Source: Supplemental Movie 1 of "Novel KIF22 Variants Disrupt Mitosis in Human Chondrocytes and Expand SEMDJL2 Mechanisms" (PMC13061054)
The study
KIF22 is a mitotic motor that binds chromosomes and microtubules and pushes chromosome arms away from the spindle poles. Variants in it are linked to a rare skeletal dysplasia, SEMDJL2. The authors express normal or patient-derived KIF22 in cultured human chondrocytes (CHON-001 line) and examine cell division.

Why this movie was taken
To compare live divisions with normal KIF22 and with two newly identified variants, each found in a patient with one altered gene copy. Three panels are stacked: wild-type KIF22-GFP (top), KIF22-E222Q-GFP (middle), KIF22-P144T-GFP (bottom). Expression is induced with doxycycline; the cells' own KIF22 is also present. Green is KIF22-GFP, found on chromosomes and spindle microtubules in mitotic cells and used to track chromosomes; magenta is SiR-tubulin (microtubules). Cells were filmed from metaphase with a 60x objective, three focal planes per time point, one frame per minute, 16 frames, played at 7 frames per second. No clock is printed. Scale bar 10 µm.

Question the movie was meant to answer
How do the chromosomes and spindle behave during division in each of the three cells, and do they differ?

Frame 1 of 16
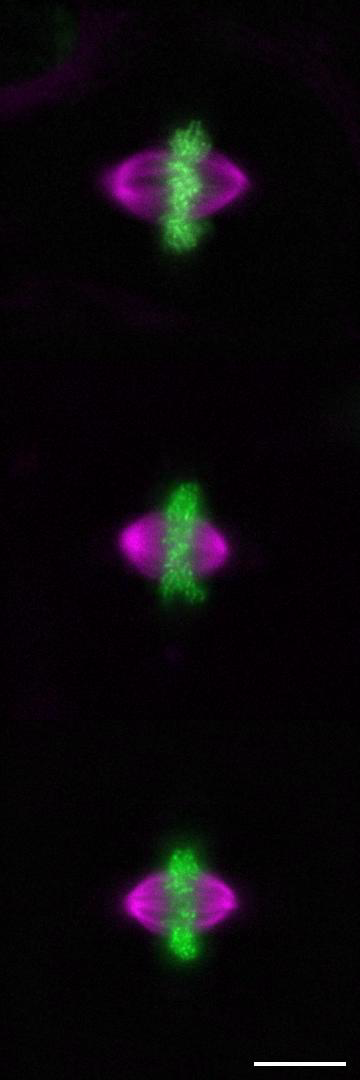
All three chondrocytes are in metaphase, with sister chromatids held together and balanced between two spindle poles. SiR-tubulin shows a complete bipolar spindle in each cell, and KIF22-GFP coats a compact plate midway between the poles, with no chromosomes stranded near either one. Chromosome arms splay outward at the plate's edges, beyond the main spindle body. Both variants therefore load onto chromosomes and, with the cells' own KIF22 present, allow alignment. The wild-type spindle is longer (about 16 µm, against about 12 µm in the others), but one cell per condition cannot tie this to genotype.

Kinetochore microtubules hold each sister pair to opposite poles, while KIF22 walks along microtubules toward their plus ends, pushing the arms away from the poles. Once cohesin is cleaved, that push must weaken so that chromatids can travel poleward. Work in other cells indicates that falling CDK1 activity and KIF22 dephosphorylation turn the motor down at anaphase. With earlier SEMDJL2 variants in HeLa cells, separating chromosomes reversed toward the middle, as if the motor stayed active; a motor mimicking constant phosphorylation did the same [PMC9302971].

Metaphase, when the push is normally on, may hide such a fault. The test comes at anaphase: whether chromatids keep separating, the spindle elongates and the cell divides cleanly with E222Q or P144T.

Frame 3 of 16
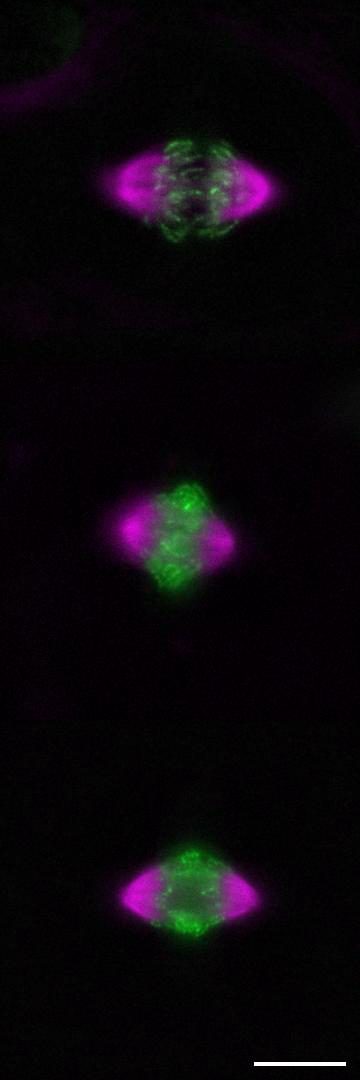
The wild-type and P144T cells are in anaphase, but the arms separate cleanly only in the wild-type cell. Its plate, just broadened a minute earlier, has split into two facing sets of chromatids about 5 µm apart with a few trailing arms between them, as its spindle lengthens to 18-19 µm. Loss of cohesion evidently frees the sisters, and shortening kinetochore fibres probably draw them poleward.

P144T chromatids started at least as early, already broadening in the preceding frame, and the spindle has grown by about 3 µm since metaphase, as much as in wild type. Its poles therefore begin to separate normally. The chromatids' leading faces now sit against the two half-spindles around a KIF22-poor centre, but bright material still spans the equator at the periphery, as if centromeres advance while arms lag. The E222Q mass has only widened and tilted, with a spindle gain of about 1.5 µm; it is probably just entering anaphase.

Wild-type KIF22-GFP drops by more than a third and resolves into sharp threads, while tubulin stays bright. Another wild-type division in this study shows no such dip, so a shift of focal plane is likelier than release or degradation. Lagging arms in P144T fit a persistent outward push, but whether chromatids will recoil is not yet visible.

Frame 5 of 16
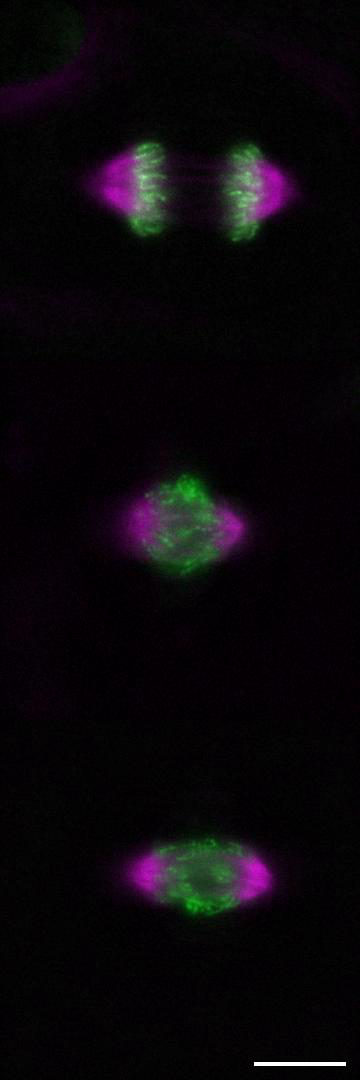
The wild-type cell now moves its chromatids poleward as two coherent sets, while both variant cells stretch theirs without parting them. Wild-type sets go from about 5 to 11 µm apart in two minutes, arms trailing. The chromatids draw nearer their poles (anaphase A) as the spindle lengthens to 22-23 µm (anaphase B), leaving a clear interzone with faint microtubules.

E222Q has also entered anaphase: its mass hollows and its leading edges press into the half-spindles, but chromatin still fills the middle and the spindle barely lengthens. P144T chromatids form a longer cage, with arms drawn along the spindle axis and bridging the equator. Its spindle, which had kept pace with wild type at first, gains only about 0.5 µm, so pole separation stalls once the arms fail to part. Kinetochores are probably pulling normally while active KIF22 holds the arms back; in HeLa cells, earlier variants slowed arms more than centromeres [PMC9302971]. Persistent cohesion or entanglement could look similar.

Wild-type KIF22-GFP is bright on chromatids again, so its earlier dimming was not lasting loss. Clean separation therefore fits a motor turned off in place rather than removed.

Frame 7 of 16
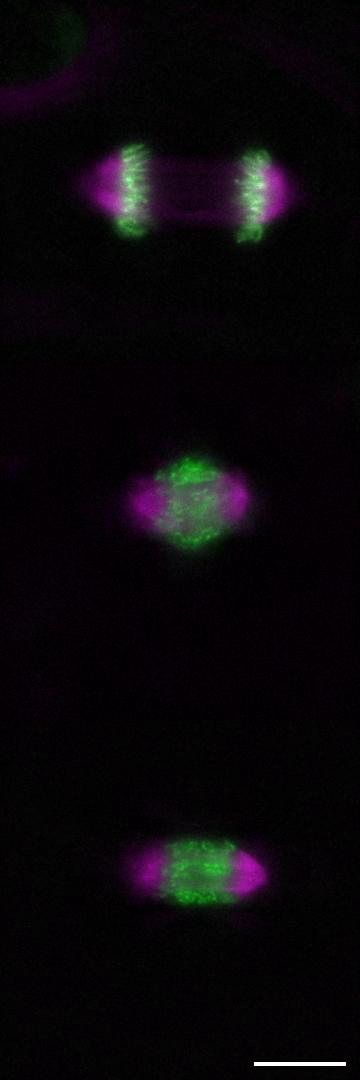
Both variant cells have begun to lose ground: their chromatids are drawing back toward the equator. The P144T chromatin cage shortens step by step along the spindle, from about 10 to 8 µm, its KIF22-poor centre fills in, and the spindle gives back roughly 1 µm, though tilt could add to this. A motor still walking toward microtubule plus ends would push arms inward and, through the kinetochore fibres, could resist pole separation too. Elastic tethers between unresolved sisters could also recoil.

E222Q retreats at nearly the same time. Its chromatin shortens along the spindle axis from about 8 to 6.5 µm, mostly in the second minute, with no net spindle elongation. KIF22-rich arms gather into belts along the two lateral edges of the spindle at the equator, with fainter chromatin between them.

Wild-type chromatids part further, from about 11 to 13.5 µm, while the spindle stays near 22-23 µm. This stretch is therefore mostly anaphase A, with chromatids closing on their poles. Interzone microtubules become more visible, probably as the central spindle bundles.

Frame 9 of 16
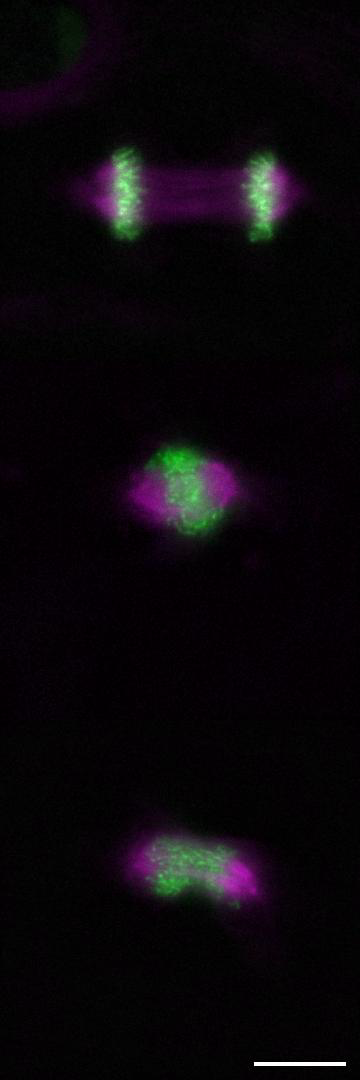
The E222Q cell's chromatids now clearly recoil. The chromatin along the spindle axis narrows from about 6.5 to 4.5 µm, mostly in the first minute, as the half-spindles close in and the spindle shortens slightly, by about 0.5 µm. The KIF22-rich belts at the two lateral edges merge with the brightening chromatin between them into a thick, plate-like band. This fits plus-end-directed motors still pushing arms inward and pulling the poles together through the kinetochore fibres, though elastic sister linkages remain possible.

P144T behaves differently. Its spindle bends, and one side of the bridging mass is indented at the equator, while the chromatin stretches back to about 9.5 µm. A one-sided cleavage furrow probably presses there, but no membrane is marked. Its earlier retreat was therefore partial and not sustained.

In the wild-type cell, anaphase B resumes modestly: chromatid sets reach about 15 µm apart and the spindle about 24 µm. Tubulin fades beside the poles while interzone bundles strengthen, consistent with kinetochore-fibre disassembly and central spindle assembly.

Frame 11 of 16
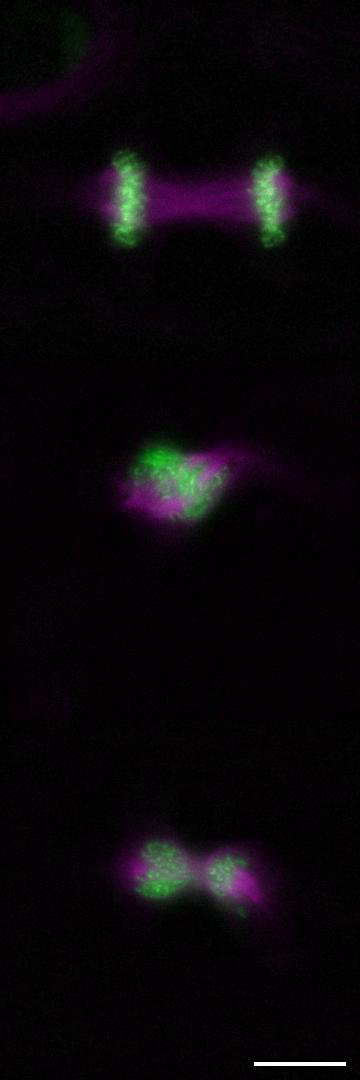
The P144T cell resumes stretching its chromatin and probably begins to cleave through it. Within a minute the bridging mass pinches from both sides into two lobes, supporting the earlier furrow guess, and the waist then narrows to a tubulin-rich strand with faint KIF22-GFP. At the same time the chromatin lengthens from about 9.5 to 11 µm and the spindle by about 1 µm, so furrow pressure and renewed pole separation may both be parting it. In HeLa cells with earlier variants, chromosome masses likewise moved apart again after recoiling [PMC9302971]. The lobes are unequal and only 6-7 µm apart, and DNA may still be trapped in the strand.

E222Q chromatids remain one mass. The belts shear past each other, one toward each pole, as the half-spindles slide out of line, and tubulin trails outward beyond one pole. Lopsided cortical pulling or cell-shape change could twist the spindle; no furrow is evident.

Wild-type sets gain barely 0.5 µm, so segregation is nearly complete. Polar tubulin wanes while the interzone brightens and narrows at its middle, consistent with central-spindle bundling and early furrow compression. Mitotic exit apparently proceeds in P144T without completed segregation.

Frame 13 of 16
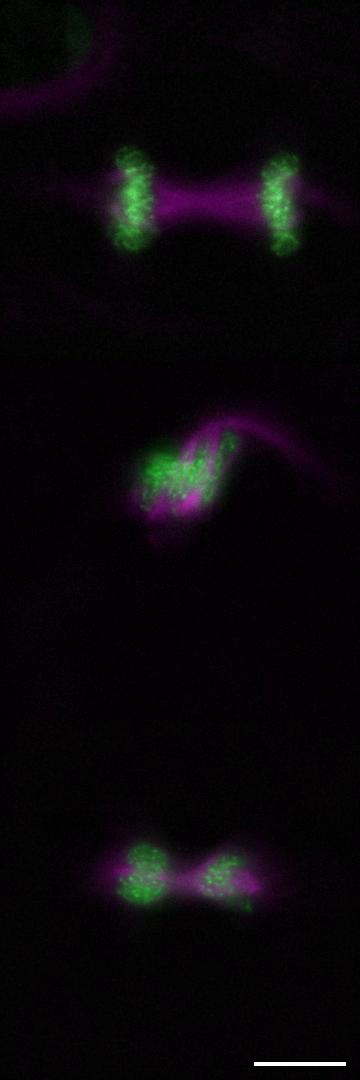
The P144T cell separates its two chromatin lobes in a second phase of anaphase movement. They move from 6-7 to 8-9 µm apart in the first minute, with little further gain in the second, while the spindle lengthens from about 16 to 18 µm, so pole separation has resumed after its stall. A tubulin-rich strand, probably compressed central spindle, now links the lobes, and its KIF22-GFP haze fades. Much of the chromatin has therefore cleared the waist, though fine DNA threads could remain. The lobes stay unequal and notched around the polar tubulin; without a kinetochore marker, centromeres and lagging arms cannot be told apart there.

E222Q chromatin still forms one mass with no clear furrow. Its half-spindles tilt into a steeper axis, and loops of chromatin reach toward one pole alongside microtubule bundles, beyond which tubulin sweeps out as a curved tail. Elsewhere its tubulin gathers into a compact bright focus on the concave flank of the mass, perhaps the displaced second pole or bundled midzone microtubules. Asymmetric cortical pulling probably stretches the spindle without resolving the chromatids, though cell reshaping could do the same.

Wild-type sets reach about 16 µm apart, while the narrowing interzone and fading polar tubulin continue the late-anaphase program.

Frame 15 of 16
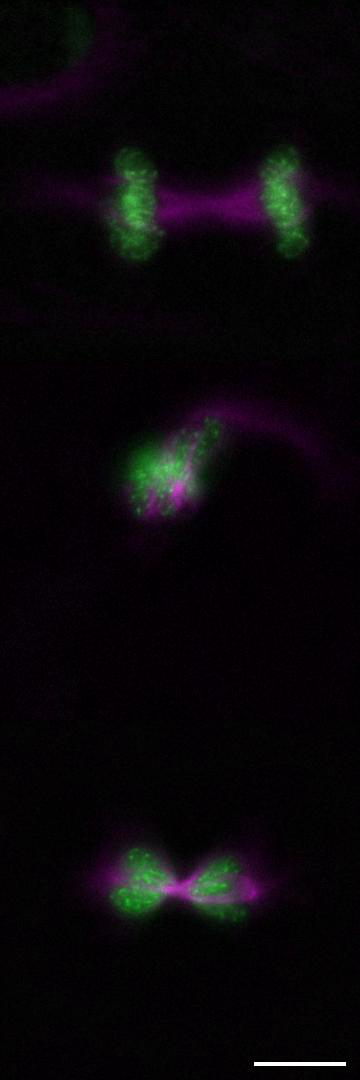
The P144T cell is probably completing furrow ingression. The linking strand tightens step by step, from nearly 3 to under 2 µm wide, and brightens into a narrow tubulin focus, as a central spindle compressed into an early midbody would. Its lobes stay about 8 µm apart, but their inner faces taper into the waist and the gap shrinks from roughly 3.5 to 2 µm. Active KIF22 could walk arms toward the plus ends gathered there; recoiling DNA tethers, or furrow reshaping, are alternatives. The cell's KIF22-GFP also rises by about a quarter, so some of this chromatin may simply have come into focus rather than moved.

E222Q chromatin remains unsegregated, with no clear furrow. Finger-like arms extend between microtubule bundles toward both poles, while tubulin thins near the tailed pole and stays concentrated in the focus on the concave flank. Kinetochore fibres at the tailed pole may be disassembling or leaving focus.

Wild-type sets hold at about 16 µm, so poleward travel is essentially over; their KIF22-GFP dims and the chromatin spreads slightly, perhaps as decondensation begins. Their interzone is still broader than the P144T waist, so cleavage is not waiting for segregation in P144T.

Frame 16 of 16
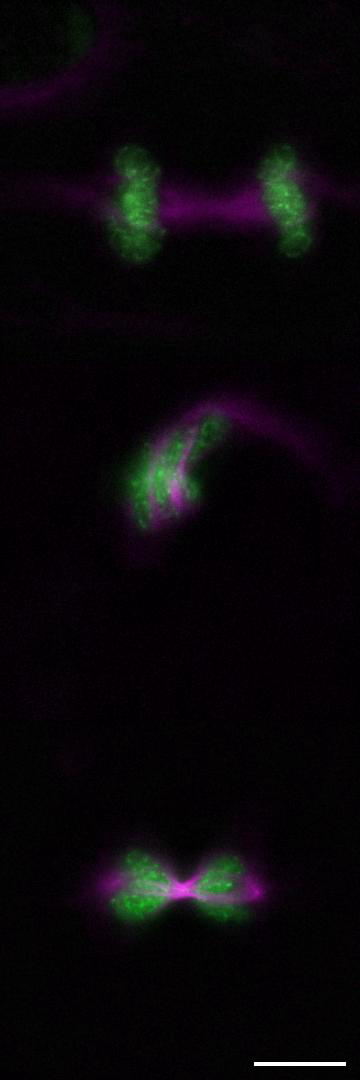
The E222Q cell stretches its unsegregated chromatin without parting it. Over this minute the mass lengthens by roughly 2 µm along the spindle and narrows slightly across it, resolving into KIF22-rich columns between microtubule bundles, one of which curves from the bright focus on the concave flank toward the tailed pole. No chromatin-free interzone or clear furrow appears, though a one-sided furrow at that flank cannot be excluded without a membrane marker. Cortical pulling or cell reshaping is probably drawing arms out along the bundles; a focus shift may sharpen the columns.

In P144T, tubulin at the waist brightens by about a third into a tight focus, and KIF22-GFP reappears there as faint strands joining the lobes, which stay about 8 µm apart. The strands could be DNA bridges or motor on central-spindle microtubules, and better focus may help reveal them; the wild-type interzone has almost no KIF22-GFP. Abscission remains unseen. Wild-type sets hold at about 16 µm.

All three cells therefore align chromosomes and start anaphase, but only wild-type segregates cleanly. Both variants fit a motor that keeps pushing when it should switch off, with different endings: apparent cleavage of recoiled, partly re-separated chromatin in P144T, none yet in E222Q. One cell each cannot show that this difference is variant-specific.

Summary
Metaphase chromosomes are balanced by kinetochore pulling and KIF22's outward push on the arms; once sister chromatids lose cohesion, that push normally must weaken. At 0 min all three chondrocytes hold aligned plates on bipolar spindles. By 2 min the wild-type cell splits its plate; its chromatid sets are about 11 µm apart at 4 min, 15 µm at 8 min and 16 µm from 12 min. Its spindle lengthens from about 16 to 24 µm, and interzone microtubules compact into a central spindle.

Both variant cells stretch their chromatin into hollow cages by 4 min, with arms still bridging the equator. The P144T spindle first elongates like wild type, by about 3 µm in 2 min, then stalls. Its chromatin partly retreats by 6 min, re-extends as the spindle bends at 8 min, and pinches into two lobes by 9-10 min. The spindle then lengthens again to about 18 µm, and a tubulin-rich waist tightens until the end. E222Q chromatin starts to retreat by 6 min, recoils into a band by 8 min, then shears and stretches as one mass. Persistent KIF22 activity probably explains both, but motor activity was not measured.

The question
The cells differ clearly. All align chromosomes and enter anaphase, but only wild-type forms two compact sets with a chromatin-free interzone (frames 4-16). E222Q starts separation, recoils by frame 9 and ends as one unsegregated mass in a bent spindle, with no clear furrow. P144T also recoils, partially (frame 7), then re-extends and appears to cleave (frames 9-16), leaving unequal lobes about 8 µm apart that taper into a waist still crossed by faint KIF22-GFP. E222Q's spindle shows little sustained anaphase elongation before it bends; P144T's elongates in two phases separated by a stall.

The movie therefore answers the question clearly for these three cells, but only partly for the variants: there is one cell each, no membrane marker, and filming stops before abscission.

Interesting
1. P144T apparently cleaves without completed segregation, and its waist is narrower than the wild-type interzone by frame 16. Mitotic exit may proceed regardless of chromatin position, and closely spaced chromatin may be caught by the furrow; in HeLa cells with earlier variants, a subset failed cytokinesis, tending to have closer chromosome masses [PMC9302971]. Moderately sure. Test with membrane and Aurora B markers, filming through abscission for trapped DNA, furrow regression or binucleation.

2. Spindle elongation stalls in both variant cells just as the arms fail to part (frames 3-7), and P144T elongation resumes once its chromatin begins to split (frames 9-13). Arm-bound KIF22 may hold the poles together through kinetochore fibres, and pole separation was also reduced with earlier variants in HeLa cells [PMC9302971]. The stall is clear here; the cause is uncertain, since DNA tethers could do the same. Test by laser-cutting kinetochore fibres or bridging chromatin, by acutely inactivating KIF22, and by imaging cohesin and ultrafine bridges.

3. The E222Q spindle bends, with a long curved tubulin tail beyond one pole and a compact tubulin focus on the concave flank of the chromatin (frames 11-16). Astral microtubules may be pulled unevenly by the cortex, or the cell may be reshaping; wild-type also extends polar tubulin late, and recoiled cells with other variants in this study trail tubulin beyond a pole. Low confidence for any variant-specific effect. Test with centrosome, cortex and membrane markers, dynein inhibition, and many cells.

